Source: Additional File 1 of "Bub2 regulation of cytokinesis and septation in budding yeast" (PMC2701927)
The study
The authors ask whether the Bub2 checkpoint pathway, which negatively regulates the mitotic exit network GTPase Tem1, affects the actin and myosin ring used in cytokinesis. They use budding yeast (Saccharomyces cerevisiae, W303 background), comparing wild-type cells with checkpoint deletion strains and with cells overexpressing tagged Bub2.

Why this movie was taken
It is the wild-type reference for the live imaging (strain KSY70, no checkpoint gene deleted). Cells express Myo1-GFP (green), which reports the myosin of the actomyosin ring at the bud neck. Living cells were filmed on an agarose pad by fluorescence microscopy with a 100x objective, one image per minute. It is a single small cropped panel, 12 frames; the printed clock (h:min:s) runs from 00:16:18 to 00:27:19, about 11 min. No scale bar is visible in the first and last frames.

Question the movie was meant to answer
In a wild-type cell, does the Myo1-GFP signal at the bud neck change in size, shape or brightness over time, and if so when and how fast?

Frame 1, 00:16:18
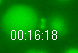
This budding yeast cell has assembled a myosin ring at its bud neck, and the ring is still wide open. Myo1-GFP, the tagged heavy chain of the cell's only type II myosin, forms a short band between the large mother and the smaller bud. The band is brighter at its two ends than in its middle, as expected for a hoop seen from the side, where the line of sight passes through more myosin at the edges. The diffuse glow in both cell bodies is probably autofluorescence plus unassembled Myo1, so only the neck band reports the ring.

From other work, septins at the neck recruit Myo1 around the time of budding, and actin joins late in mitosis. Once the mitotic exit network, switched on by the GTPase Tem1, lowers Cdk activity, the ring constricts while vesicles deliver membrane and chitin synthase builds the primary septum behind it. Bub2, with Bfa1, holds Tem1 inactive until the spindle is properly positioned.

Here that brake is intact, so this cell sets the normal behaviour and timing against which the mutants are judged. An open ring fits any stage before constriction; without a spindle or DNA marker, one frame cannot show whether mitotic exit has begun.

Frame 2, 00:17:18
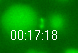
The cell keeps its myosin ring open through this minute, with no measurable constriction. Myo1-GFP still spans about the same width of the bud neck, and its two bright edges remain separate with a dimmer middle, so the hoop has neither closed nor visibly lost myosin. The slight straightening of the band is within what a small tilt or focus change would produce.

The bud's diffuse glow looks rounder, but it is blurred and could reflect a small movement of the bud or its contents; it says nothing about ring closure.

A steady ring means the trigger for contraction has probably not yet taken effect at the neck. The cell could still be waiting for Tem1 activation, or mitotic exit could already be under way upstream; Myo1 alone cannot separate these. One minute of stability gives a baseline for timing any later shrinkage.

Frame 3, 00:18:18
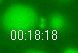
The ring remains open for a second minute, so the wild-type cell still shows no clear constriction. Myo1-GFP keeps two separate edges with a dimmer middle across nearly the same width of the bud neck. The edges may lie very slightly closer together and the upper one looks a little fainter and more spread out, but these differences are about as small as the earlier frame-to-frame wobble, and a slight tilt or focus change could cause them.

In other work on budding yeast, a ring closes over several minutes once contraction starts, so its first minute could be too subtle to detect here. The cell is therefore either still holding the ring open or only just starting to close it. A continued approach of the two edges would support the second reading. The mother's diffuse glow shifts a little, but this does not report on the ring.

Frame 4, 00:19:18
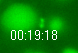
The cell still holds its myosin ring open after three minutes, though the ring may be starting to narrow. The two Myo1-GFP edges remain separate with a dimmer middle, and the gap between them looks slightly smaller, by less than a tenth. This is the second small change in the same direction, which weakly favours early constriction, but each step is close to the frame-to-frame wobble.

The upper edge is compact and bright again, so its fainter, spread-out look a minute ago was probably a focus or tilt effect rather than myosin leaving the ring.

If contraction has begun, it is slow so far. In other work, ring closure is coupled to septum growth, so early narrowing could be limited by how fast membrane and chitin are added as well as by myosin pulling. Neither is labelled here. The bud's glow shifts slightly, together with a small shift of the ring, probably reflecting minor cell movement.

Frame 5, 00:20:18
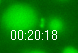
The cell still holds a wide ring, but the ring is beginning to lose myosin. The two Myo1-GFP edges sit about as far apart as a minute ago, so the slight narrowing, roughly a tenth since the start, has neither advanced nor reversed. That is too small to call constriction.

The ring is fainter, mostly at its upper edge, and its middle now stands out less sharply from the ends. Its total Myo1 signal has fallen for a second minute and is about a sixth below its early level. If the ring were shrinking without losing myosin, its Myo1 should become more concentrated, and the opposite is seen. A slight focus or tilt change could explain the upper edge, which faded and recovered earlier, and bleaching may add to it; real loss of Myo1 would need to persist.

Four minutes in, the cell probably still holds its ring before obvious contraction, but Myo1 alone cannot show whether Tem1 signalling has already begun.

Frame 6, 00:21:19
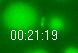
The cell is remodelling its ring before closing it: the myosin band draws together into a thinner line and loses Myo1 while still spanning almost the same width of the neck. In this minute the band becomes about a fifth thinner along the mother-bud axis, in both its upper and lower halves, and its total Myo1-GFP signal drops by about a fifth, to roughly two thirds of its early level. The upper edge fades from a distinct spot into a streak; the lower edge stays bright.

A focus shift is a poor explanation, because blur would broaden the band, and the mother's outline is as sharp as before. The band is slightly more slanted, and a ring turning more edge-on could look thinner, but that should not remove signal.

In other work, Myo1 is held at the neck first by the septin linker Bni5, which leaves as cytokinesis begins, and then by Iqg1; without Bni5 the neck's peak Myo1 is about a third lower [PMC12591035]. Septin splitting also precedes ring contraction by 4 to 5 minutes [PMC6193047]. The cell is probably releasing its septin-bound myosin and keeping the contractile ring, but neither septins nor Bni5 are labelled.

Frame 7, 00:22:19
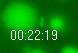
The cell holds its thinned ring open for another minute, with the same amount of Myo1 as a minute ago. The band spans nearly the same width of the neck, so the two sides have not drawn together. Its lower edge is slightly dimmer, but total Myo1-GFP in the ring is almost unchanged, at about two thirds of its early level.

The earlier drop has therefore persisted without deepening. That makes a passing focus change or a tilt hiding the upper edge less likely, and steady bleaching would have continued to lower the signal. A step of loss followed by a pause fits the release of one pool of Myo1 from the neck, leaving a more compact ring.

The sides remain apart, so contraction has not visibly begun. Neighbouring cells and the neck shift only slightly, which is probably sample drift. The trigger upstream may already have acted, since thinning could be part of preparing the ring, but Myo1 alone cannot show this.

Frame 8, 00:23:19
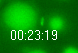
The cell may now be starting to close its ring. The Myo1-GFP band is shorter by roughly a tenth, mostly because its lower end has moved inward, and the bright lower spot now stretches toward the middle instead of standing apart as a compact edge. Mother and bud barely move, so drift alone does not explain the shortening, but a small tilt could, and the step is only a little larger than the earlier wobble.

Total Myo1 in the ring holds level for a second minute at about two thirds of its early amount. The earlier loss has not been regained, so it was probably real and not a brief focus change, and the pause argues against steady bleaching. With the amount unchanged, myosin drawn into a smaller hoop would bring the edges together and fill in the dim middle, much as seen here.

If this is contraction, Tem1 signalling has probably already acted upstream. Continued shortening would confirm it.

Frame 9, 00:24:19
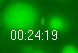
The cell is now closing its ring. The Myo1-GFP band has shortened by roughly another fifth in one minute, the second step in a row and larger than the earlier wobble, while mother and bud barely move. This supports reading the previous frame's small shortening as the start of contraction, which puts visible onset at about 00:22 to 00:23, after some six minutes with an open ring.

The lower end again moves further than the upper, so closure may be off-centre, though a tilt could exaggerate this. The two edges have merged into one short streak, as expected when a hoop becomes too small to resolve its sides.

The shorter band is no brighter, so total ring signal has probably fallen. That suggests Myo1 is leaving as the ring shrinks, which fits other work, although focus and bleaching could contribute. Tem1 signalling has presumably acted already, and septum growth probably follows the ring inward, but neither is visible here.

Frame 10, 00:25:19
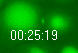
The cell keeps closing its ring: in this minute the Myo1-GFP streak shortens by roughly another third, to a single small spot with its peak in the middle. A third consecutive step the same way makes contraction much more likely than tilt. Both ends now move inward by similar amounts, which weakens my suggestion that closure was off-centre.

The ring's total Myo1 signal falls by nearly half in the same minute, so myosin is leaving about as fast as the hoop shrinks. This agrees with other work, in which the density of Myo1 in the ring stays roughly constant while its amount falls with the circumference [PMC6193047]. The mother and bud glow does not fade, so a general loss of illumination is unlikely; focus is a lesser possibility. In other work, the primary septum grows in behind the ring [PMC7710916]; it is not labelled here.

The spot is nearing the resolution limit, so its length may now understate how far the ring has closed. The bud's glow shifts slightly away from the mother, but this does not show that the cells have separated.

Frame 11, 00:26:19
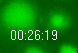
The cell has nearly finished with its myosin ring: Myo1-GFP at the neck has halved again in one minute, leaving a faint but still distinct trace with about an eighth of the ring's early signal. The trace is round, with no resolvable width, so the ring has closed to about the resolution limit and most of its Myo1 has gone. Mother and bud glow stay about as bright, so dimmer illumination does not explain the loss; this glow may not be GFP, so it is only a weak test of bleaching. Focus could still dim so small a spot, but the loss continues the earlier trend.

Visible closure has therefore taken about three to four minutes from its onset near 00:22 to 00:23. Contraction and disassembly probably ran together, with Myo1 released as the hoop shrank. In other work, wild-type rings likewise contract to a point before disappearing [PMC1559645].

The mother, spot and neighbours drift together, but the bud's glow does not fully follow, so it lies slightly further from the mother. That could be bud movement or shifting contents; it does not establish separation.

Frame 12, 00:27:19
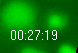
The cell has cleared its myosin ring from the neck: the faint Myo1-GFP trace of a minute ago can no longer be told from background, and no band or spot replaces it. A focus shift could hide so weak a remnant, but loss follows naturally from the preceding shrinkage and dimming. Bleaching is an unlikely main cause, because the ring's signal fell in two bouts with a pause between them.

This wild-type cell therefore kept an open ring of nearly constant width for about six minutes, during which the ring thinned and lost about a third of its Myo1. It then closed and dismantled the rest within roughly four to five minutes, from onset near 00:22 to 00:23. Tem1 signalling and septum growth probably underlie this sequence, but neither is labelled here.

The bud's glow now lies slightly closer to the mother's, reversing the earlier widening, so that widening was probably cell movement or shifting contents rather than separation. In other work, daughters part only after enzymes digest the septum, so ring loss does not show that the cells have separated.

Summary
A budding yeast cell divides by closing an actomyosin ring at the bud neck. In other work, septins recruit Myo1 there. Tem1-driven mitotic exit later permits septin splitting and then constriction, coupled to primary septum growth, and Bub2 restrains Tem1 until the spindle is positioned.

This wild-type cell held its ring open from 00:16:18 to about 00:22:19, at first as two bright edges with a dimmer middle: a hoop seen from the side. Before clear shortening the ring was remodelled. Between about 00:19 and 00:21 the Myo1-GFP band thinned along the mother-bud axis and lost about a third of its signal, then held that level until 00:23:19. The band shortened slightly at 00:23:19, unmistakably at 00:24:19, and became a small spot at 00:25:19, a faint trace at 00:26:19 and undetectable at 00:27:19. During this closure its signal fell again, to about half, a quarter, an eighth and then none of the early level. The pause between the two falls makes steady bleaching an unlikely main cause. The ring probably contracted and released Myo1 together. Tem1 activity, septins, actin, septum growth and cell separation were not visible.

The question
Yes: the Myo1-GFP signal changes in size, shape and brightness. The ring keeps nearly constant width for six minutes, narrowing by no more than about a tenth or so, while it thins and dims. It then shrinks from a band to a streak, a spot and nothing. Onset of clear shortening lies near 00:22 to 00:23, and closure with loss takes about four to five minutes, within the one-minute sampling. Published wild-type cells closed the ring in a little under four minutes on average [PMC4957831]. Frames 00:16:18 to 00:22:19 show the open ring, 00:20:18 and 00:21:19 its thinning and loss, 00:23:19 to 00:25:19 the shortening, and 00:26:19 to 00:27:19 the disappearance.

The movie answers clearly for this cell, but only partly for wild type generally: it shows one cell, one focal view and no scale bar. Onset relative to mitotic exit and absolute Myo1 amounts remain unresolved.

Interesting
First, the ring thinned and lost Myo1 before it clearly shortened. Confidence that this is real is moderate: the loss was not regained, the mother's outline stayed equally sharp, and one ring in the companion Bub2-overexpression movie also thins and dims well before it shortens. The released pool may be the septin-bound Myo1 held by Bni5, which leaves the neck around the onset of cytokinesis; without Bni5, peak Myo1 is 35% lower [PMC12591035]. That cause is a guess. Imaging Myo1 with Bni5 and a septin in Z-stacks would test it; bni5 deletion cells should lack this first loss.

Second, the shrinking ring never became clearly brighter, as conserved myosin in a smaller hoop should. Myo1 probably leaves during closure, consistent with a roughly constant density in a shrinking ring [PMC6193047]. Confidence is moderate. Summed intensity against ring diameter, with bleaching correction, would test it; blocking Myo1 degradation or release should leave a brighter remnant.

Third, the diffuse glow stays separated from the ring by dimmer gaps, and the bud's glow brightens slightly while ring Myo1 disappears. Some of it may be vacuolar autofluorescence rather than free Myo1, since W303 strains commonly carry ade2, and ade2 cells store pigment in the vacuole [PMC8407705]. If so, its steadiness says little about GFP bleaching. Confidence is low, given the blur. An untagged control, extra adenine and a vacuole membrane dye would distinguish these.

